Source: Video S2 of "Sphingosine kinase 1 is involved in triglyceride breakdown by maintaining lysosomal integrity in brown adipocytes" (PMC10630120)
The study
The authors use mice, and brown adipocytes differentiated in culture from mouse brown fat precursors, to test what sphingosine kinase 1 (SphK1), an enzyme that makes sphingosine 1-phosphate (S1P), does in these cells.

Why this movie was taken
It is one of three live movies (S1-S3) comparing untreated cells with cells given a drug for 3 h before imaging: PF-543 (10 µM, SphK1 inhibitor) or 4-DP (100 µM, inhibitor of the S1P-degrading enzyme Sgpl1). The caption does not name the treatment; from the order in the text this is probably PF-543, but that is not certain. The cells are probably wild type. Red is LAMP1-mCherry (transfected lysosome marker); green is BODIPY 493/503 (lipid droplets). Single panel, spinning-disk confocal, 37°C. Images are stated to be taken every 10 s; the printed clock runs from 0:00 to 5:00, presumably min:s, over 91 movie frames. Scale bar 20 µm.

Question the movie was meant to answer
What do the lysosomes look like in these cells, and how, if at all, do they move over the recording?

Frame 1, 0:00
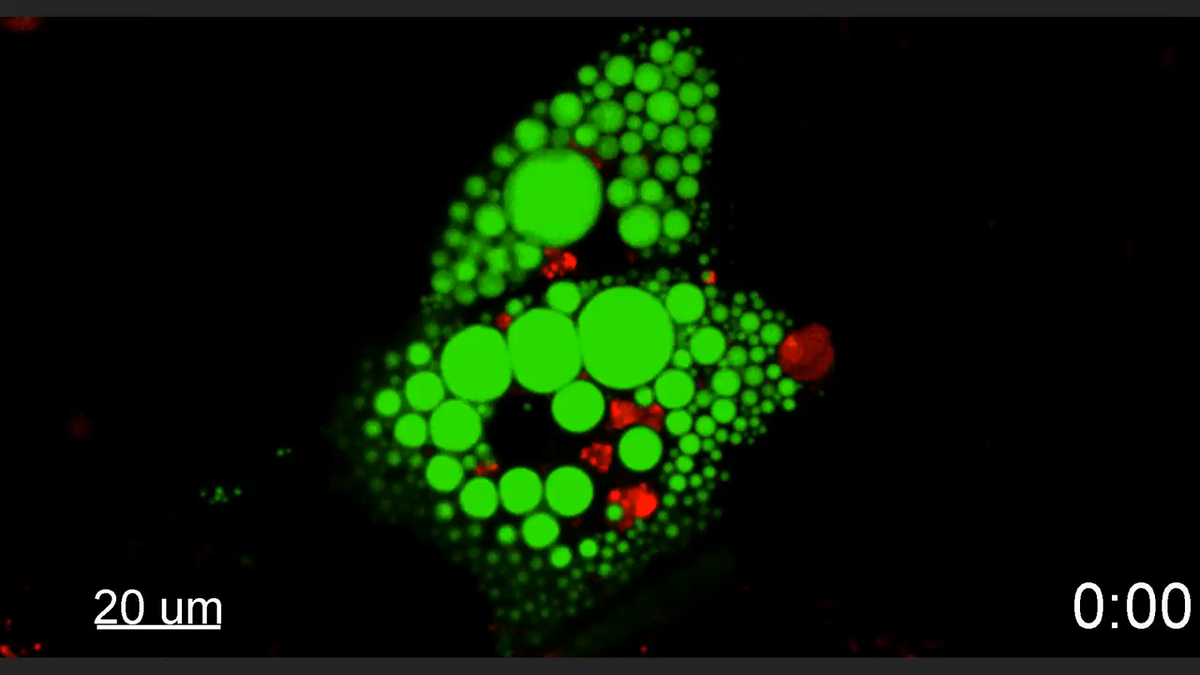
These two neighbouring brown adipocytes store triglyceride in many separate droplets, the multilocular form that gives lipases a large surface and lets nearby mitochondria burn fatty acids for heat. Lysosomes, marked by LAMP1-mCherry in their limiting membrane, degrade material delivered by endocytosis and autophagy, including some droplet lipid, and break down sphingolipids to sphingosine. SphK1 phosphorylates sphingosine to S1P, which Sgpl1 can then destroy. Blocking SphK1, probably the treatment here, should let sphingosine build up and could disturb lysosomal membranes, fusion or transport; the movie asks whether lysosome form and movement show this.

At the start, both cells are heavily loaded with BODIPY-stained lipid, from droplets under a micrometre to a few about 15 µm across. Their lysosomes are not spread through the cytoplasm: most LAMP1 signal sits in a few irregular clumps, about 3–7 µm wide, wedged between droplets. In the lower cell, several clumps border a droplet-free space that is probably the nucleus. Some clumps are granular, as packed small lysosomes would be, but the upper cell's main clump and the clump farthest from that cell each also hold a larger, smoother body about 3 µm or more across, which could be an enlarged lysosome or several unresolved ones. A rounded LAMP1-positive body about 9 µm across at the lower cell's edge is filled with signal rather than outlined, so a cell fragment or bleb fits it better than a giant vacuole. Without an untreated cell or a second time point, neither drug effect nor motility can be judged yet.

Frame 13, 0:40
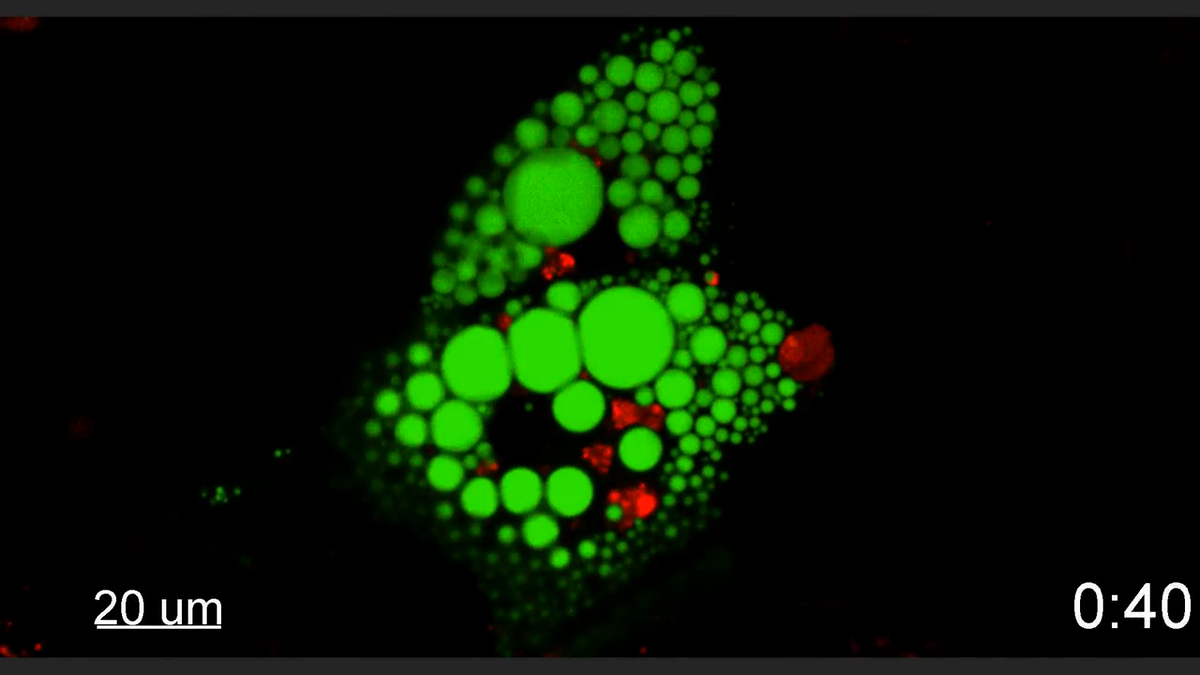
The lysosomes stay where they are: over 40 s each LAMP1-positive clump keeps its place beside the nucleus or between droplets, and none visibly splits, merges or sends a lysosome out. Only the bright granules within some clumps, most clearly the one below the upper cell's largest droplet, shift slightly, as confined jostling would produce. In other cells, motor-driven lysosomes can cover several micrometres in this time, so sustained transport appears to be rare here, although short runs or single dim lysosomes could be missed. Crowding by droplets, clustering of lysosomes to one another, or dynein holding them near the nucleus could each explain this; a drug effect needs the untreated comparison.

The droplets also hold their sizes and positions, and tightly pressed neighbours do not fuse. BODIPY dims in the upper cell without droplet shrinkage, pointing to bleaching rather than lipolysis. The rounded LAMP1-positive body is unchanged, making a rapidly growing or retracting bleb less likely.

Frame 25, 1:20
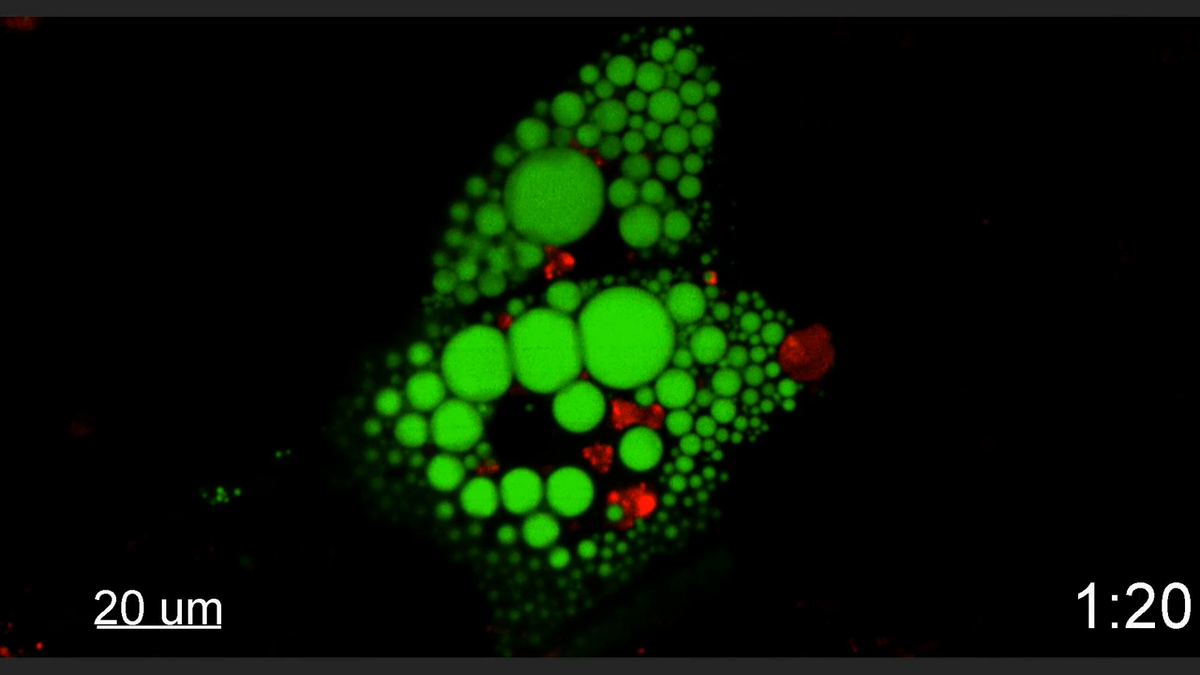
The lysosome clusters remain anchored for a second 40 s stretch, so their immobility now looks like a lasting state rather than a pause between runs. Each LAMP1-positive clump keeps its outline beside the probable nucleus or between droplets, and none visibly divides, fuses or exchanges a carrier with another. Inside the upper cell's clump, the small bright granules still shift by about a micrometre or less beside a rounder, larger body, without net travel. Such jostling suggests separate lysosomes that are loosely held or caged, rather than one solid mass, though rearrangement below this resolution cannot be excluded.

At the very end, one very dim LAMP1-positive spot appears between small droplets near the lower cell's upper edge. It is probably a single small lysosome or LAMP1 carrier entering the focal plane, and so the first sign that not all LAMP1 membrane is locked in the clumps.

The droplets neither shrink nor coalesce, and flattened neighbours stay distinct, so their surface coats are probably intact. BODIPY fades further in the upper cell at constant droplet size, again favouring bleaching; the lower cell's signal may be too saturated to show it. The rounded LAMP1-positive body keeps its size, position and internal pattern.

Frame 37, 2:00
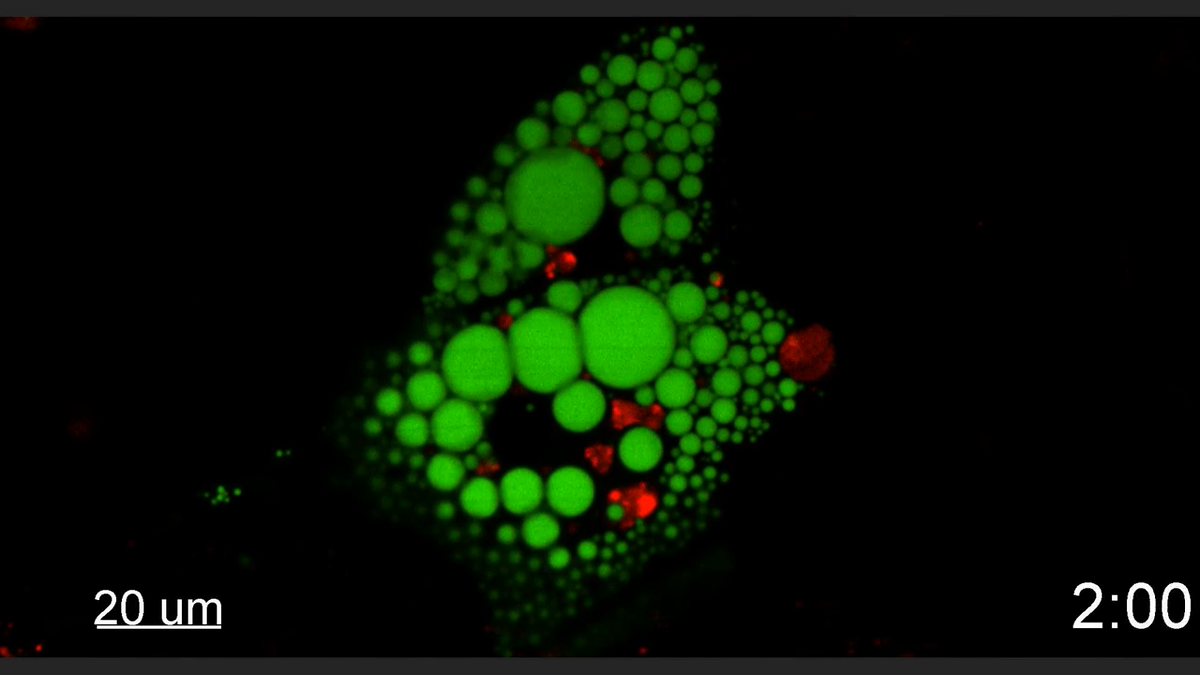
The clustered lysosomes remain anchored through two minutes, but a free one now moves. The dim LAMP1-positive spot near the lower cell's upper edge travels about 2.7 µm outward by about 1:34, waits there, then jumps back more than 2 µm within about 4 s at 1:40–1:44 and halts between two small droplets. Such a fast, reversing excursion is what opposing microtubule motors would produce, so transport probably still works here; the spot is faint enough that its identity across the jump is an inference.

The clumps near the lower cell's probable nucleus keep their outlines and release no visible carrier. In the upper cell's clump, two small granules separate more clearly from the larger round body, whose LAMP1 signal is concentrated in a cap on one side; this supports separate lysosomes held together over one fused mass.

A brighter LAMP1-positive body hugging a tiny droplet at the lower cell's upper edge shifts by almost a micrometre, lipid and membrane together, while neighbouring droplets move much less. They may be tethered, or the lysosome may be taking up lipid; this resolution cannot separate contact from engulfment.

BODIPY now dims visibly in the lower cell too, while its droplets keep their size, so bleaching rather than lipolysis accounts for both cells.

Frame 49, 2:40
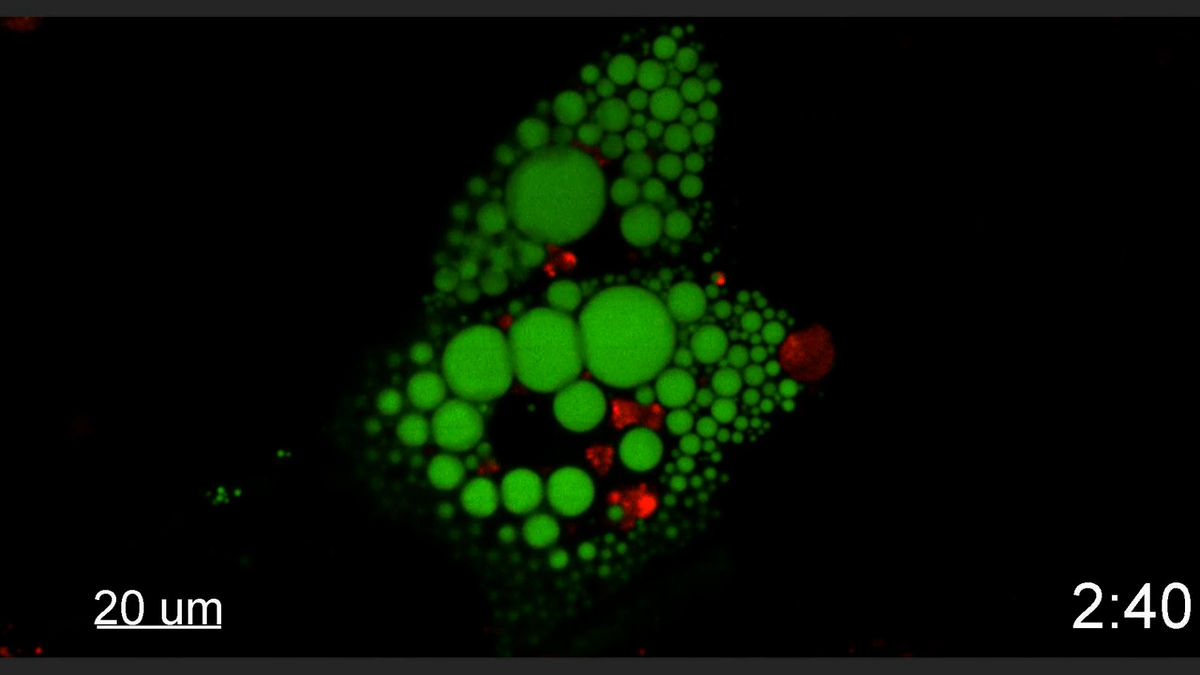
The lysosome clusters stay anchored through another 40 s, and their movement is still confined reshuffling. In the clump farthest from the upper cell, the separate bright granule facing the nucleus dims by about a fifth, a little more than the general fading, but stays in place and distinct, so a small shift in focus explains it and fusion need not be invoked. In the upper cell's clump, the two small granules draw closer together beside the larger round body, without leaving it.

The free lysosome that ran to the cell edge and back rests between its two droplets for a few seconds more, then fades from view by about 2:20, probably by leaving the focal plane. Its pause shows that even a mobile lysosome can be stationary for tens of seconds among packed droplets.

The small lysosome–droplet pair at the lower cell's upper edge stays together and moves about 0.6 µm outward, while LAMP1 signal becomes more prominent relative to BODIPY and the axis joining the two swings by roughly 25 degrees. The pair is probably turning as it moves, so this is not evidence that the lysosome is digesting the lipid. Its persistence favours a stable association over chance overlap.

The droplets keep their sizes and boundaries as BODIPY fades further, so there is still no visible lipolysis or coalescence.

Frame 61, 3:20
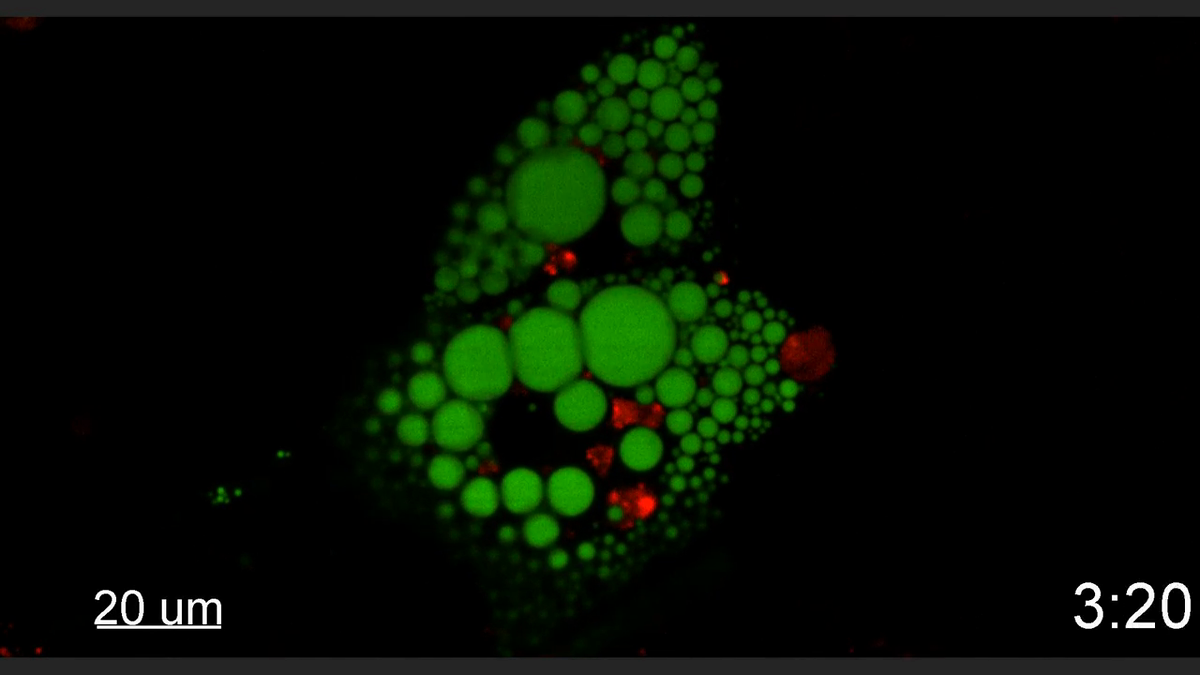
The lysosome clusters remain anchored past three minutes, with only their members rearranging. In the upper cell, the bright granules below the largest droplet again shift by less than about a micrometre within the clump. The clumps beside the lower cell's probable nucleus keep their outlines, and none visibly sends out a carrier. Repeated reshuffling without net travel fits caging or tethering better than complete immobility, but cannot identify what holds the lysosomes.

A dim single lysosome in the gap between the lower cell's brightest clump and the row of droplets below the nucleus is a slow exception: since the start it has crept about 2 µm away from the nucleus, nearly half of that in these 40 s, while nearby droplets hardly moved. Such slow drift could come from short motor steps against crowding, or from diffusion along the gap.

The small lysosome–droplet pair at the lower cell's upper edge shifts by roughly half a micrometre, its BODIPY and LAMP1 centres keeping the same 0.7–0.9 µm separation they have had throughout. That constant spacing supports a tethered pair, with no sign that its lipid is being consumed. A small droplet nestled against the lower cell's brightest clump also keeps its size, so close apposition does not bring visible lipid breakdown on this timescale. BODIPY continues to fade without droplet shrinkage.

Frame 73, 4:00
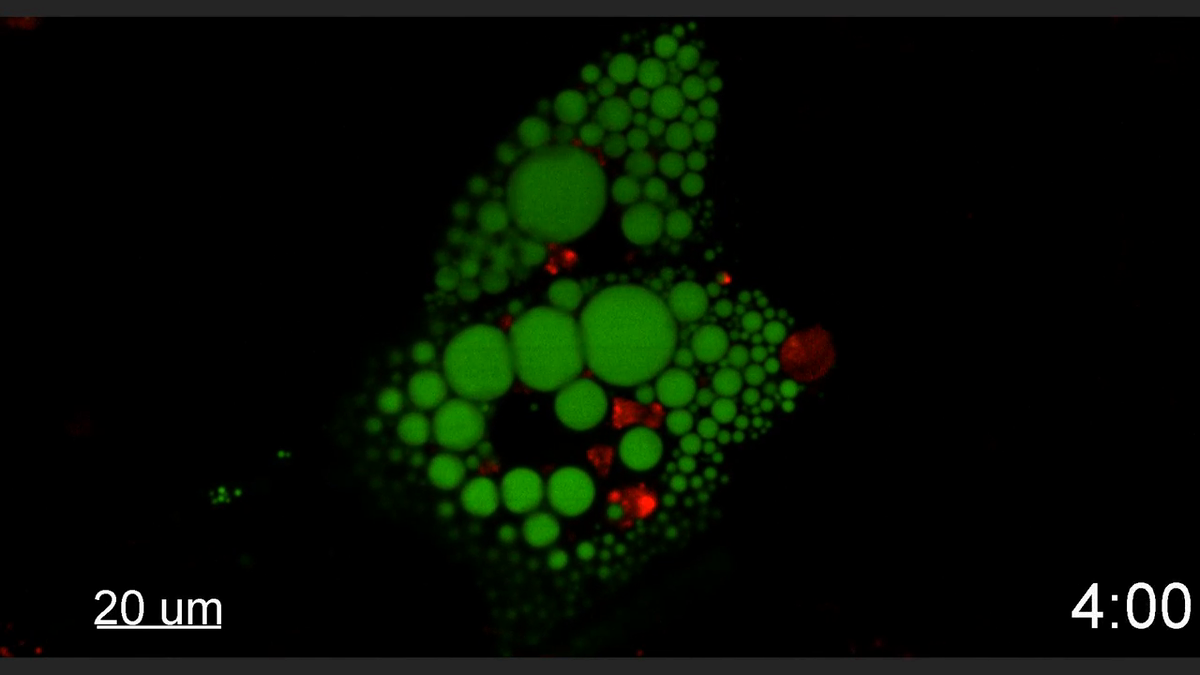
The lysosome clusters stay anchored through four minutes, and the clumps beside the lower cell's probable nucleus keep their outlines without visibly sending out a carrier. In the upper cell, the bright granules below the largest droplet again change their spacing by a fraction of a micrometre. Such bounded motion is what caged or tethered organelles would show, although brief runs between exposures could still be missed. In a thin chain of lysosomes above that droplet, one spot becomes about twice as bright, probably by rising into focus. The dim lysosome that crept away from the lower cell's nucleus has now nearly faded out.

The small lysosome–droplet pair at the lower cell's upper edge creeps outward by about 0.4 µm, its LAMP1 and BODIPY signals still in contact. A nearby tiny droplet moves by about the same amount in this interval, and the upper cell's droplets and main clump have been drifting slowly away from the lower cell, by roughly half a micrometre so far. Movement of the local cytoplasm or cell edge therefore probably carries the pair now, at least in part.

The droplets neither shrink nor merge as BODIPY fades. LAMP1 signal fades at a similar rate in most places while droplet edges stay sharp, consistent with both labels bleaching rather than an overall focus loss.

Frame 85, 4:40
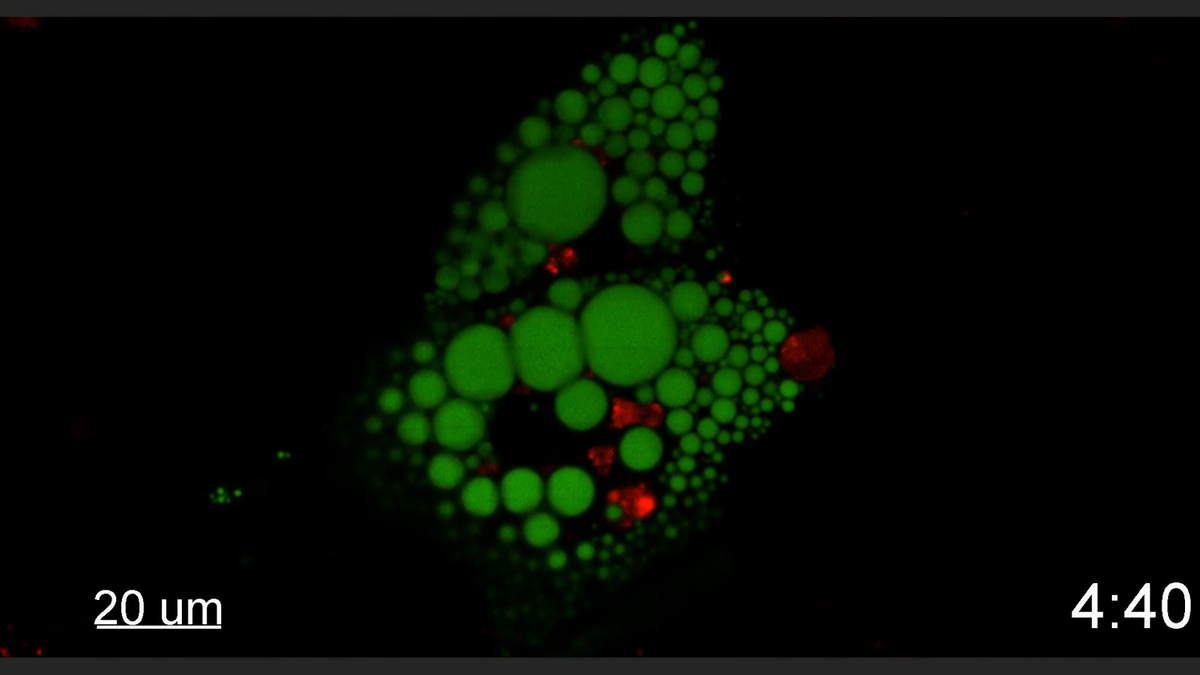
The lysosome clusters remain anchored at nearly five minutes, with no visible splitting, merging or departing carrier. The upper cell's granules still shift slightly within their clump, and the bright cap on its larger round body dims while its signal becomes more even; this may be a turn of the body, a focus change or bleaching, and need not mean its contents changed. The clumps beside the lower cell's probable nucleus keep their outlines. Since the granules have repeatedly rearranged without spreading, their motion looks bounded, as expected for lysosomes caged by droplets or tethered to one another. What holds them, and whether a drug contributes, cannot be told without untreated cells.

The small lysosome–droplet pair at the lower cell's upper edge stays together but has almost stopped, moving less than 0.2 µm in 40 s. Tiny droplets near it keep drifting slowly, so passive carriage alone does not explain the pair's whole path; tethering to the cell edge, a stalled motor or a physical barrier could each have halted it.

The droplets, including the one against the brightest lysosome clump, keep their sizes, so lipid breakdown remains undetectable on this timescale.

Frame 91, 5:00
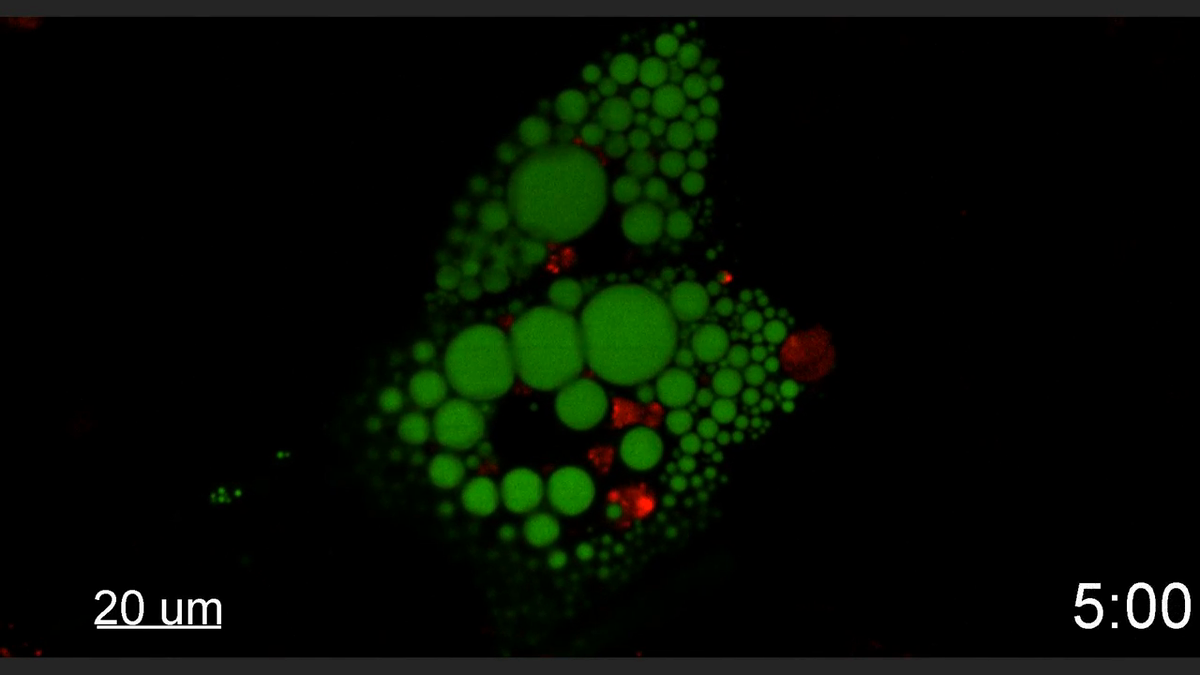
The lysosome clusters end the recording almost where they began. Over this last 20 s the clumps beside the lower cell's probable nucleus hold their outlines, and the upper cell's granules shift only slightly among themselves. Over the whole recording that upper clump has moved somewhat under a micrometre away from the lower cell, in the same direction as its cell's droplets, so much of this is the cell shifting rather than lysosome transport. The small lysosome–droplet pair also stays put and in contact.

Across five minutes, then, most LAMP1 membrane is clumped and jostles locally, with no visible carrier leaving a clump and no visible fusion between clumps. The dim spot that ran to the cell edge and back between about 1:20 and 1:50 suggests that motor transport is not abolished, so crowding, mutual tethering or perinuclear retention of the clumped lysosomes is a likelier cause than a general failure of motors. If SphK1 is blocked here, accumulated sphingosine could promote such clustering, but only the untreated movie can show whether these cells differ from normal.

The rounded LAMP1-positive body has kept its size and pattern throughout, as a cell fragment or stable bleb would. The droplets neither shrink nor merge, so their lipid stores stay visibly intact.

